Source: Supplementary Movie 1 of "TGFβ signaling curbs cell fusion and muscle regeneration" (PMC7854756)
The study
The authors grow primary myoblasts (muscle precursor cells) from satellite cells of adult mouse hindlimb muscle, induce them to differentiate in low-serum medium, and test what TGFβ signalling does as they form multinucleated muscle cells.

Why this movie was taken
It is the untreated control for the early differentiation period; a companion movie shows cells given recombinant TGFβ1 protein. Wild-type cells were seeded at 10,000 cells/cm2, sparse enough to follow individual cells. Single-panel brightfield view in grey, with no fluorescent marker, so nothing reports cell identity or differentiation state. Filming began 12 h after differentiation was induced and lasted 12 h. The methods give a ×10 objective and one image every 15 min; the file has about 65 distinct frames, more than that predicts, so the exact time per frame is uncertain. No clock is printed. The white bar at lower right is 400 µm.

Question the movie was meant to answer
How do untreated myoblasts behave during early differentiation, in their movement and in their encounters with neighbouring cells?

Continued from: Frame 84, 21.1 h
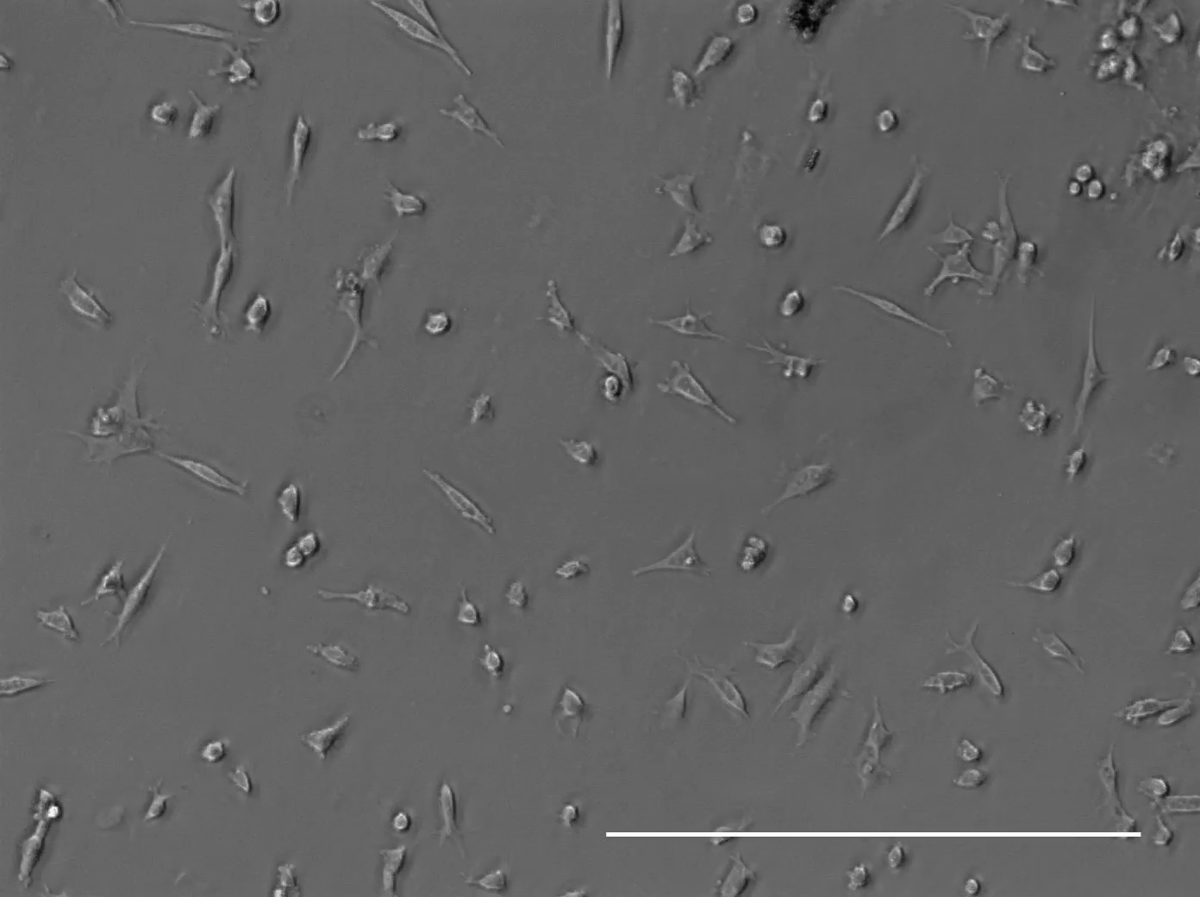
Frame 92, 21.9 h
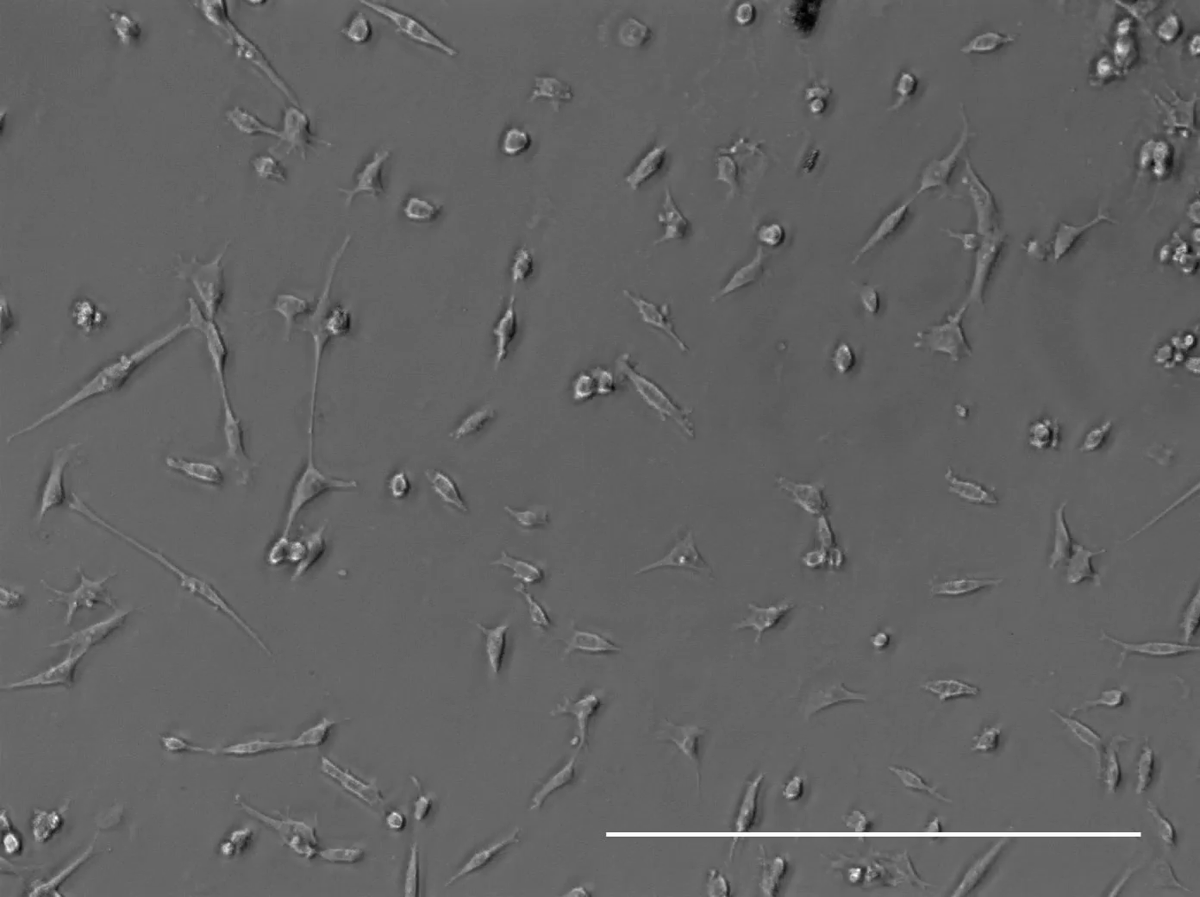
The myoblasts now stretch first and attach afterwards, building several extended contact networks on the left side. One unattached spindle holds its place and lengthens from about 115 to 155 µm before a ruffled cell reaches its lower end. That cell then becomes triangular, and the link thins to a thread, leaving the two spanning about 230 µm. Opposing traction across an adhesion probably explains this better than fusion. Another cell now touches the spindle's side, and the lower cell contacts a rounded pair.

Beside them, a second spindle joins a chain at a branched junction that holds for about 20 minutes while its arm extends from roughly 140 to 165 µm. A third lengthens from about 125 to 190 µm until its tip meets a neighbour. Anchored adhesions may let crawling cells search farther for partners.

One myoblast probably dies. A spindle at the far left, almost stationary for about five hours, shortens and within about half an hour becomes a compact, blebbed clump at the same site. This looks like apoptosis, which is known in a fraction of myoblasts early in differentiation [PMC7206035], though no death marker reports it.

Turnover persists: the side-by-side group in the lower centre dispersed early, while contacts in the upper right rearrange into an arched chain. There is no clear evidence of fusion.

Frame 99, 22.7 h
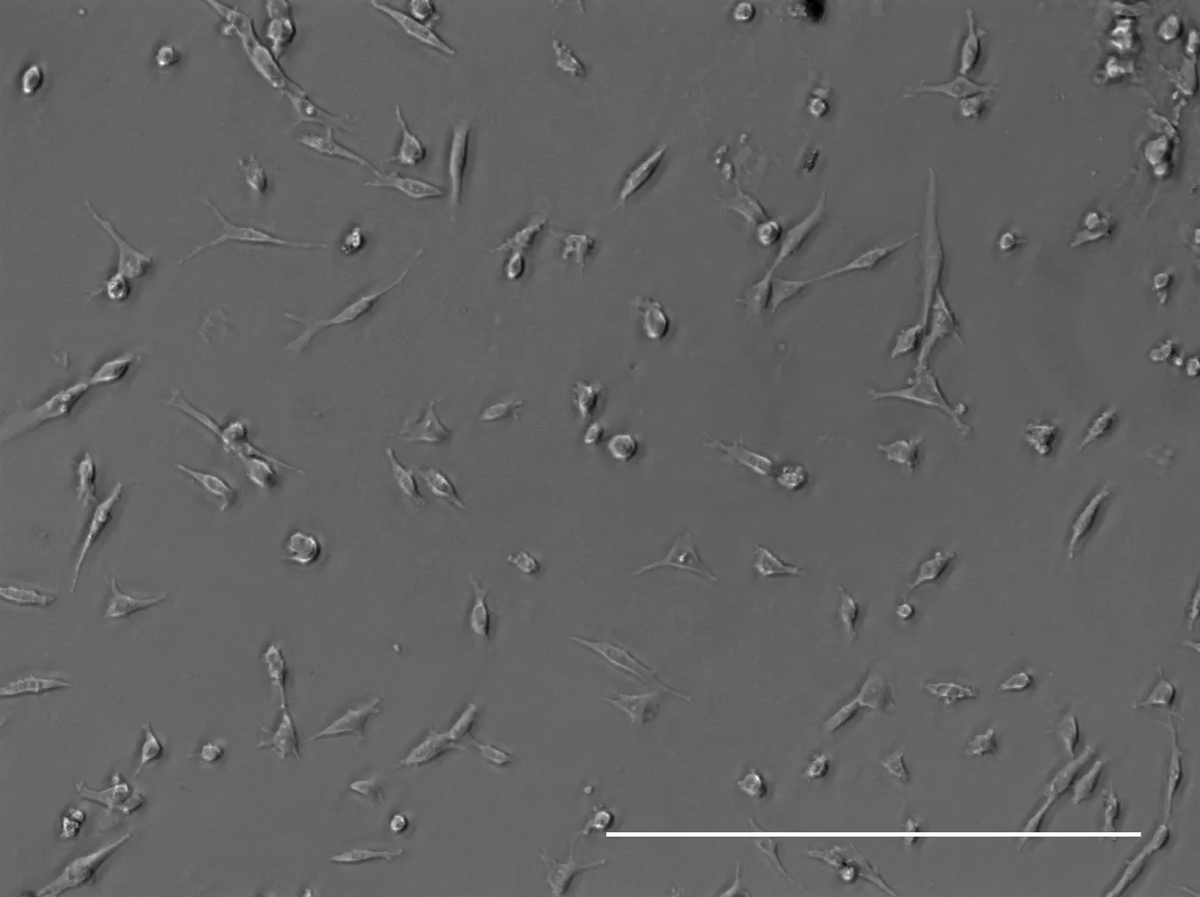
The myoblasts now lose the long attachments that linked them on the left, while extending new ones elsewhere. The thread between the 230 µm partners is lost first, within about 15 minutes, so that adhesion yielded rather than becoming fusion. The branched junction drops its lower arm next. The 190 µm spindle lets go of its neighbour yet stays about 200 µm long, then retracts or leaves within roughly 10 minutes. Its length therefore depended on its anchored ends, not on a partner.

In the upper right, the arched chain reorganises around a spindle of about 150 µm, now joined at its lower end to a triangular cell and crowded by others. At the upper left, end-to-end cells build a chain of about 200 µm.

The blebbed clump at the far left acquires a partner: a branched cell reaches it and ends with its body against it. C2C12 myoblasts can engulf apoptotic cells [PMC12897927], so clearance is possible, but only attachment is visible.

The rounded pair below the lost thread now appears as a single notched body. Overlap, tight adhesion, engulfment or fusion could explain this. At the former compact pair's site, the rounded bodies that had regrouped now stand apart. A flat triangular cell right of centre has held its site since about 19.2 h, another sign that motility differs between cells.

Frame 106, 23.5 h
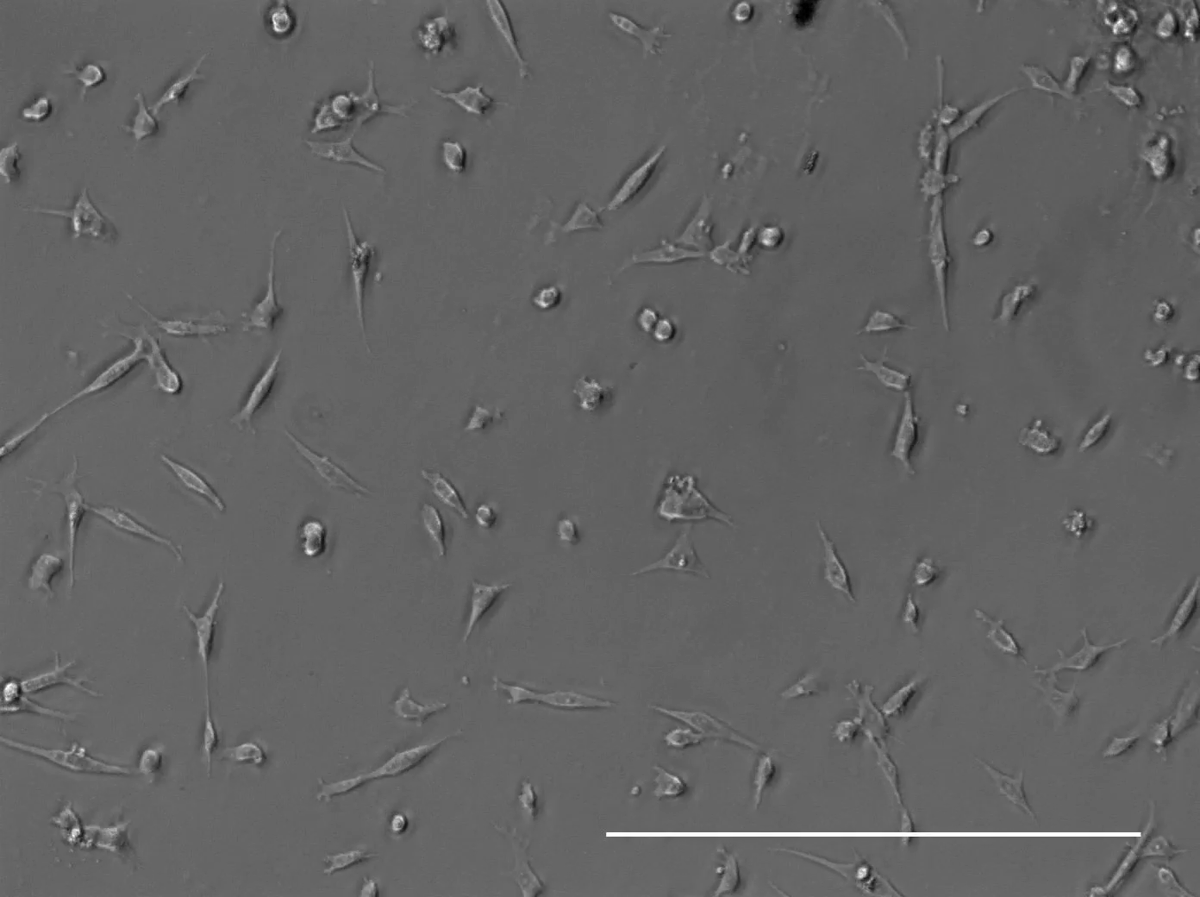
The myoblasts keep running the same cycle of anchoring, stretching, meeting and letting go. On the left, a spindle carrying a rounded cell stretches out and is then part of an end-to-end pair of about 155 µm, whose upper tip meets the neighbouring chain in an inverted V. Within about 15 minutes the pair has come apart, so that join was probably adhesion rather than fusion. Beside it, a forked cell lengthens from about 120 to 150 µm, swings to a new orientation and leaves a faint retraction fibre behind, as expected when a trailing end releases under tension.

From a compact granular clump nearby, two slender processes steadily extend in opposite directions, reaching about 105 µm without a partner. The clump may be a living cell protruding from both ends, or a slender cell may be stretching beneath a dying one, as another slender cell briefly lay across it at about 22.4 h. It is therefore weak evidence that the granular cell is viable.

The upper-left chain dispersed, while the upper-right spindle dropped its triangular partner and gained others above, forming an overlapping chain of about 200 µm. The notched body shows two lobes again, which weakens fusion there. No fusion is evident.

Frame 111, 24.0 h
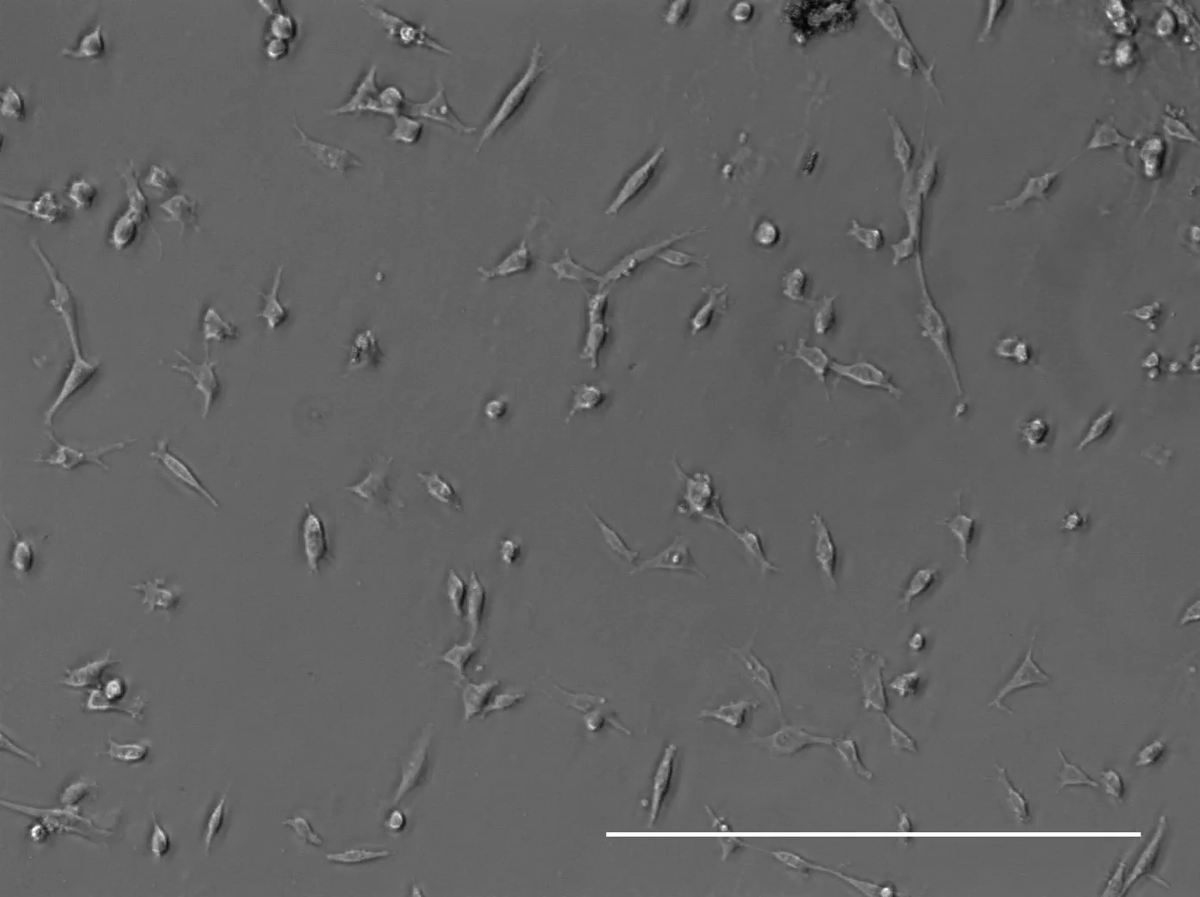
At the end of filming the myoblasts are still crawling, elongating and swapping partners, with no confirmed fusion. In the upper right, the lower spindle moves steadily away from its chain yet stays attached through a lengthening, thinning process, so the group now spans about 225 µm. This adhesion probably bears traction. On the left, the inverted V takes on extra cells, then sheds a broad one and leaves an end-to-end pair of about 140 µm with a narrow neck.

The 105 µm processes at the granular clump are withdrawn within about 15 minutes, and the clump shifts about 50 µm along their line. Clump and processes thus moved as one, whether as a single cell or as a contracting cell dragging its cargo, and the elongation was not a settled step in differentiation.

The two-lobed body instead becomes a single smooth spindle of about 55 µm at the same site. Fusion is possible, but a ruffled cell appeared beside it just beforehand, so one partner may have crawled off.

Across the 12 hours, contact was frequent and mostly reversible. That is the baseline for comparison with TGFβ1-treated cells.

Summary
Myoblasts in low serum must find, hold and finally merge with partners; in other work, crawling and adhesion precede Myomaker- and Myomerger-driven fusion [PMC5793351]. This movie mainly shows the searching and holding steps. At 12.0 h most cells were single, many of them compact. Within the first hour they proved highly motile, and pairs, chains and clusters formed and broke. Contacts became more extensive at times, including a branched hub at 13.7 h (gone by 14.3 h) and a side-by-side pair at 15.1 h that slid out by 16.0 h into three bodies in a 230 µm line. From 13.5 h onward, spindles repeatedly stretched to 125–200 µm, often without a partner, then retracted or left. A compact pair stayed together for about three hours, then parted without visible fusion near 21 h. A minority hardly moved: a round cell kept its place from about 14.3 h and a flat triangular cell from 19.2 h. Another long-stationary spindle collapsed into a blebbed clump near 21.8 h, probably dying. At 24.0 h, cells were still crawling and linked in chains up to about 225 µm. The share of elongated outlines shows no steady rise before or after the optics changed at about 19.0 h, so there is no clear advance to multinucleated cells.

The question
Untreated myoblasts crawl actively, reshape repeatedly and meet neighbours often, at tips, along sides and in chains. Only about 40% of cell-sized outlines still cover their old footprint one image (about 11 min) later, and about 13% after two hours, against 5% expected by chance. Most contacts last minutes to tens of minutes; a few last an hour or more. Compare the hub at 13.7 h with its loss by 14.3 h, and the 230 µm linked partners at 21.9 h with their separation by 22.7 h. Absolute rates stay uncertain because the frame interval is, and fast cells cannot always be followed. The movie cannot establish fusion frequency: nuclei and membranes are unlabelled, so rare fusions could be missed. In the untreated companion filmed from 36 h, the same outline measure does rise (elongated share from about 50% to 67%, longest outline from about 270 to 640 µm), so long, merged or overlapping cells would have been detectable here. Alone this movie says nothing about TGFβ; the treated early companion gives similar footprint values (41% and 15%), one field each.

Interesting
1. Elongation occurs without partners and reverses within minutes (14.0 h, 17.9–19.0 h, 21.1 h, 22.6 h). Length may therefore reflect anchorage and contractility more than commitment. I am fairly sure of the behaviour, unsure of the cause. In micropatterned C2C12 cells, elongation raises contractility and moves YAP out of the nucleus, favouring differentiation [PMC6820726], so shape could also act upstream. Track cells with live myogenin and YAP reporters, and perturb myosin or Arp2/3.

2. Contacts stretch into thin links as cell bodies move apart (13.7, 16.0, 21.9, 24.0 h). Adhesions probably bear traction, and crawling may test or break them before fusion. Moderately sure. Combine traction microscopy with labelled N- and M-cadherin, which can substitute for each other [PMC4728358], and inhibit contractility to see whether contacts last longer.

3. Contact lifetime and motility vary widely between cells, and long contact did not visibly ensure fusion, as in the compact pair. Partners may differ in fusogen expression or differentiation state, be recently divided sisters, or be dying. This is speculative, and pair identity is imperfect. Mix two cytoplasmic colours, label nuclei, add a death reporter and image every few minutes, then stain tracked pairs for Myomaker, myogenin and a proliferation marker.

